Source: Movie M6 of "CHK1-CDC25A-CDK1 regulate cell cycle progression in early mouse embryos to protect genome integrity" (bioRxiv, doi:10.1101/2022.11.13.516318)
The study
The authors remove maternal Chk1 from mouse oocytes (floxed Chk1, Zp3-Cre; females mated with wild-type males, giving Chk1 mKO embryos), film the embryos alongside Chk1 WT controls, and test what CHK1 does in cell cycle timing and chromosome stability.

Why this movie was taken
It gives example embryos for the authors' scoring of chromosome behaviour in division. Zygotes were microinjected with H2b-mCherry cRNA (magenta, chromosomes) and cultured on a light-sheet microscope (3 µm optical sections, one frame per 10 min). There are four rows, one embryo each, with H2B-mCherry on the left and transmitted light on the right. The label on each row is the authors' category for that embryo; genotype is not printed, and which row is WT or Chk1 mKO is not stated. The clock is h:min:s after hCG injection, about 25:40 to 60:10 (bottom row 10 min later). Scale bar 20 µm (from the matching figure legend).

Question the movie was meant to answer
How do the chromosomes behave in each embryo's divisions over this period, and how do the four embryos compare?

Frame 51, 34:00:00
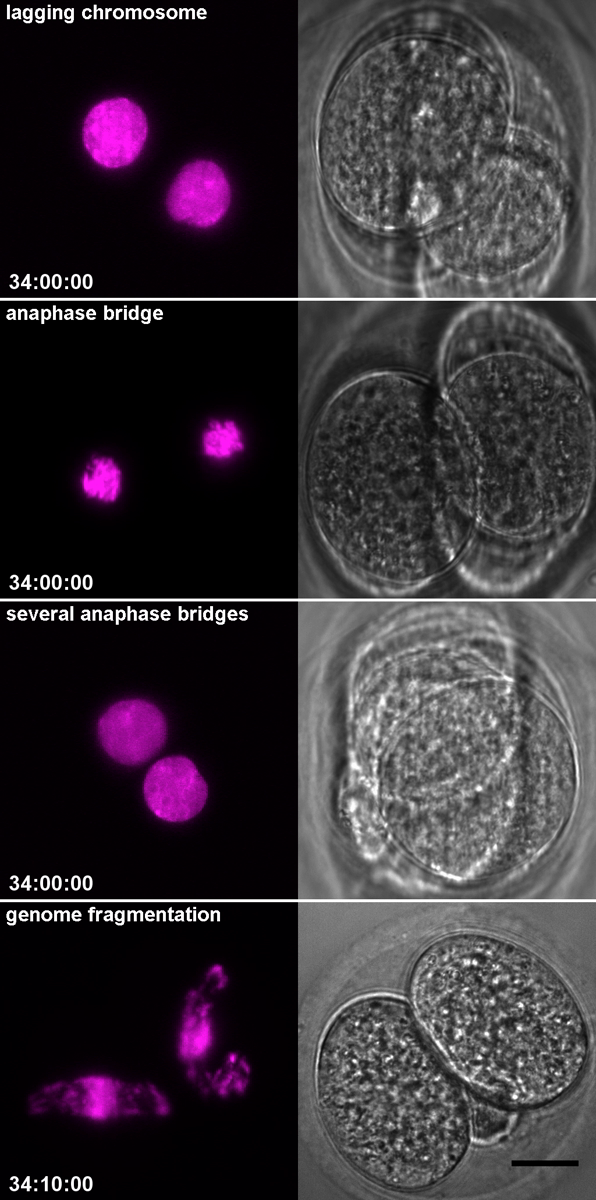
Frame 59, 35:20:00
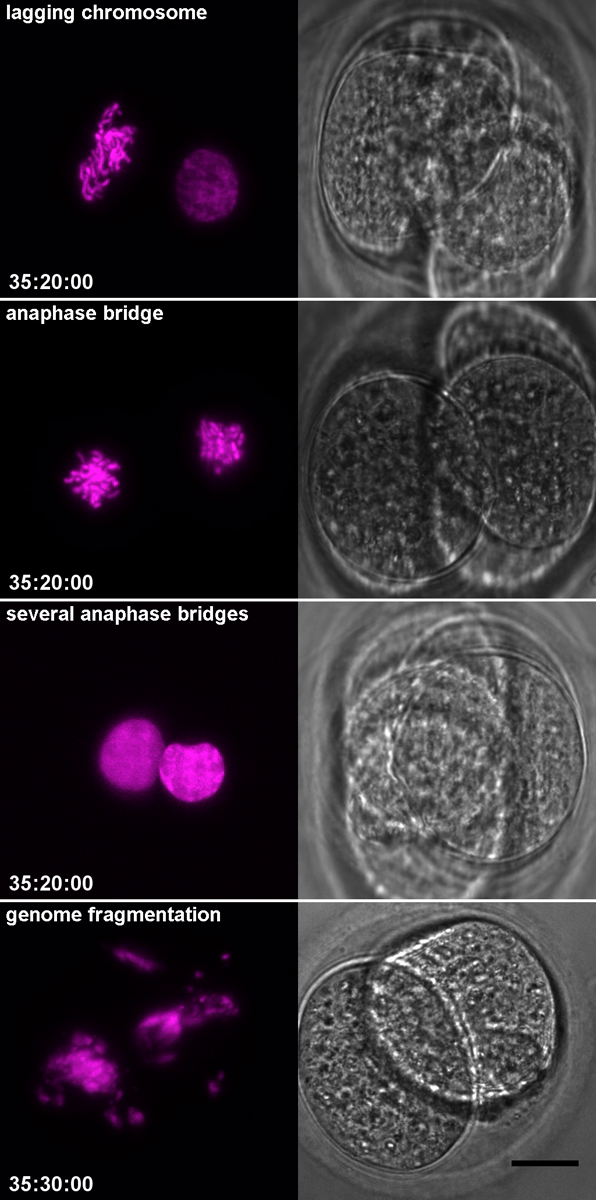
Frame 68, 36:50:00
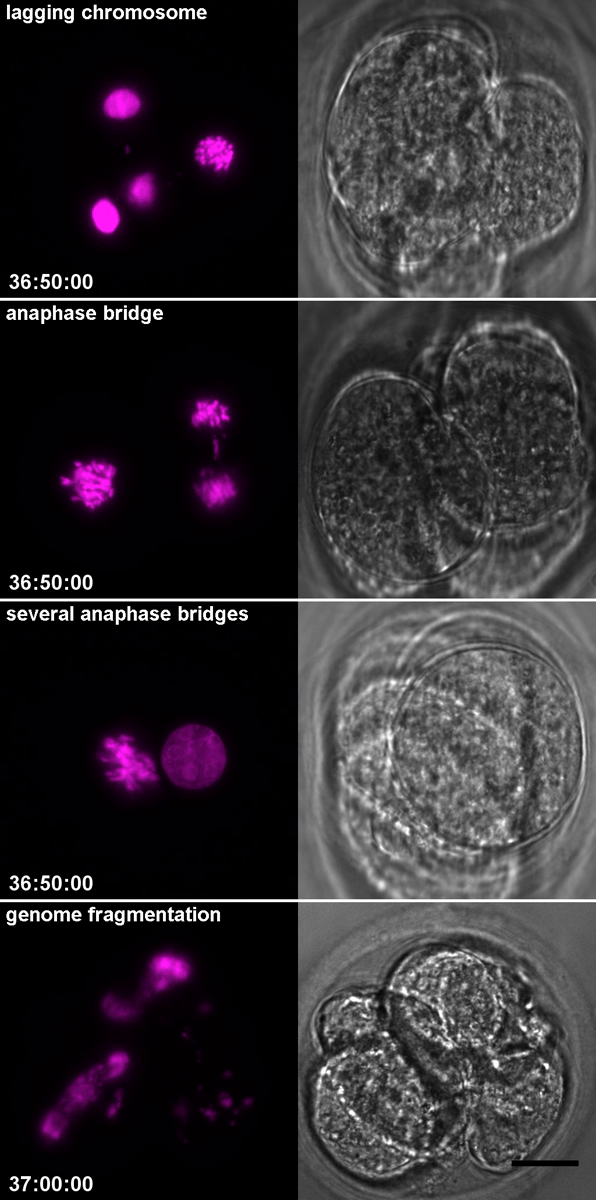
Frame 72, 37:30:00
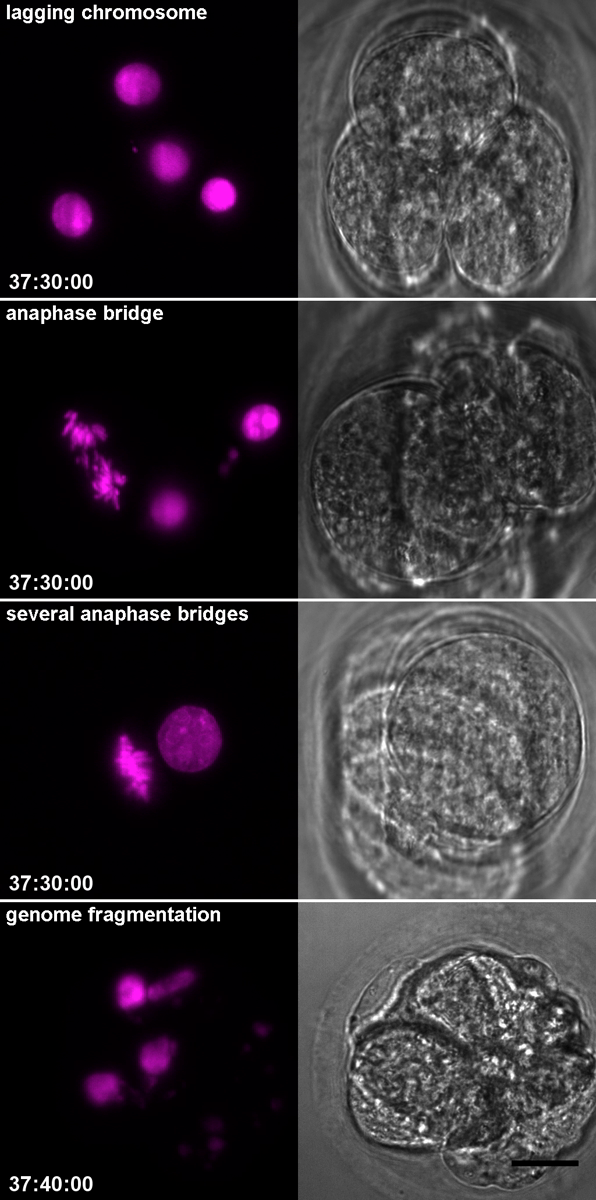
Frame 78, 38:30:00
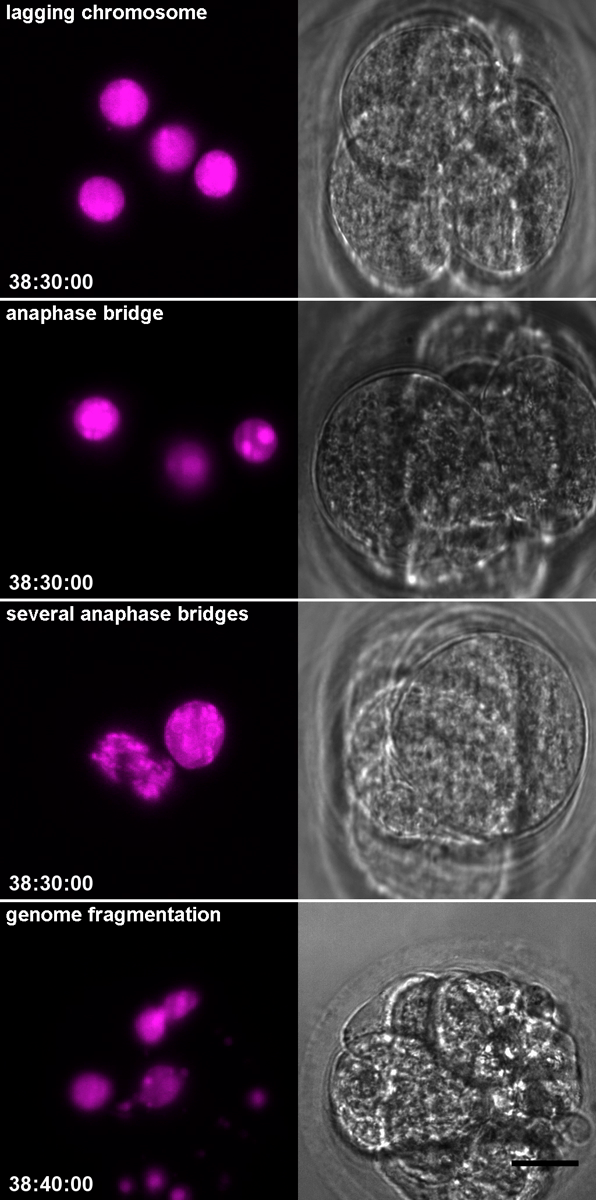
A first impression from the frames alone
The shorter the preceding interphase, the longer mitosis lasts. Times read from envelope loss to anaphase or cleavage fall as interphase lengthens. About 3.5 h of interphase gives about 3.4 h of mitosis ('genome fragmentation'), and 5.5 h gives about 2.8-3.3 h (both 'anaphase bridge' cells). About 7 h gives about 2 h ('several anaphase bridges', early cell), and about 20 h gives about 1 h (its late sister). About 22 h gives about 30-40 min ('lagging chromosome', third round). The 'lagging chromosome' second mitoses are an exception, at about 6 h then about 75-85 min. Unreplicated DNA is known to disturb chromosome attachment. The inference is that unfinished replication is read out as spindle checkpoint delay, so mitotic length might report how incomplete S phase was. Few cells, different mitotic rounds and 10-min sampling limit the claim.

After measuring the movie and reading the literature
Early-dividing embryo cells spend longer in division
In these movies all 11 mouse 2-cell embryo cells that entered division many hours too early took 80-200 minutes to divide, against 30-70 minutes in nine control cells, but the time spent beforehand predicts the delay only loosely, two cells that waited a normal day also stalled, and a link to unfinished DNA copying is untested.

The question is whether the length of mitosis tells how far DNA copying had gone when a cell was pushed into division too early. The tests that would settle it (a replication marker per cell, checkpoint inhibition, the full dataset) cannot be run on these movies, and the cleanest available counter-case went against the rule. In M5, two class II blastomeres with 22-25 h of interphase took 100 and 290 min; the second stayed condensed and then cleaved. M2 class II cells took 30 min.

The timings in the note are correct. In M6, cells with 3.5 h of interphase took about 200 min, 5.5 h gave 170-200 min, 7 h gave 120 min and the 20 h sister 60 min; the lagging-chromosome embryo took 80 min after about 6 h. The correlation is -0.88, in 8 cells of 4 embryos chosen as examples.

Across the movies, 11 of 11 early-entering class I cells (6 embryos) took 80-200 min, against 30-70 min in 9 of 9 wild-type, Cdc25a mKO and rescued cells (5 embryos; exact p=0.004 on embryo means). That step repeats in M2 and M5. A gradient among the early cells is weak: 7 cells with 320-350 min of interphase span 80-200 min, and without the fragmentation embryo, whose endpoint is cleavage rather than anaphase, the trend is not significant (p=0.07). The severity of bridging does not follow the delay either.

The source paper already reports the main effect in another form. Wild-type 2-cell embryos forced from G2 into mitosis at 44 h, when few still incorporated EdU, had mitoses of 1.8 h instead of 0.8 h, and 66% mis-segregated (Fig. 7). Most class I embryos also entered from G2 (14 of 15). So overtly unfinished S phase is not required. The inhibitor may slow mitosis by itself: in cultured cells the same drug lengthens mitosis and couples it to entry time, also with the spindle checkpoint weakened, though with the opposite sign of correlation (PMC5077699). The authors allow that class I cells may be slightly under-replicated, so replication could still contribute.

What is seen is a longer second mitosis in early-entering Chk1 mKO cells. What is inferred, at about 55%, is that altered and premature CDK1 activation is the main cause. Mitosis length in Chk1 mKO was not found in the figures or PDF passages viewed. This is a modest extension of a known effect, not a new rule.

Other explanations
1. Unfinished replication read out by the spindle checkpoint (first reader), about 20%. For: the shortest interphase (row 4, 3.5 h) has the most fragmented chromatin. An M1 zygote driven in from S phase at about 23:40 has no intact nucleus again by 36:00, and 8% of such zygotes divide. The authors allow that class I cells may be mildly under-replicated. Against: 14 of 15 class I embryos entered from G2. Defect severity does not follow delay: M2 class I has multiple bridges at 90-110 min, while M6 row 2 has one labelled bridge at 170-200 min, and the row 3 late sister has bridges after 60 min. M5 class II took 290 min after 24.7 h. No replication or checkpoint marker exists in these data, so it is untested rather than excluded.
2. DNA damage, tangled chromosomes or loss of CHK1's own mitotic roles, independent of timing, about 20%. For: M5 class II; class II G2 cells have more gammaH2AX foci with normal DNA content. Against: M2 class II, 2 of 2 cells at 30 min.
3. Selection and endpoint artefact, about 5% for the step, much more likely for the gradient, which leans on row 4. The M6 embryos were chosen as category examples.

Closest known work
Source preprint (opened), Fig. 7D: premature second mitosis from G2 under WEE/MYT inhibition is longer and error-prone. Same stage and direction; different perturbation, no per-cell correlation.
PMC5077699 (opened), nearest published paper: mitosis is normally uncorrelated with entry time (r=0.047); compromising CDK1 positive feedback makes it longer, more variable and correlated with entry time (r=0.55). Same idea of coupling between interphase and mitosis; differs in cell type, in no Chk1 loss, and in the positive sign.
PMC5575289 (passages opened): mouse second M-phase 57-76.5 min, first 96-111 min. Baseline only.
PMC5650293, PMC10965688, PMC3123354 (abstract openings only): prolonged mitosis after WEE1 inhibition; spindle checkpoint in mouse embryos.
What is left as new: long second mitoses measured in Chk1 mKO class I cells themselves (11 of 11), with an uncertain negative trend.

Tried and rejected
Pooling mitotic rounds was rejected: first mouse mitoses are normally longer (80-100 min here). M3 mKO2 cells, about 13 h interphase with CDK1 inhibited, condense and re-form nuclei without clear division, so were excluded. The second M5 WT cell was too out of focus to time. Intensity timing was rejected because the display is rescaled. Segmentation merged touching nuclei in row 3, so was only a check. The 290-min M5 class II cell was checked for being a dead nucleus: chromatin is condensed at frames 175-203, then splits and the cell cleaves at 204-206. Cell-level p values treat sisters as independent, so embryo-level tests were added.

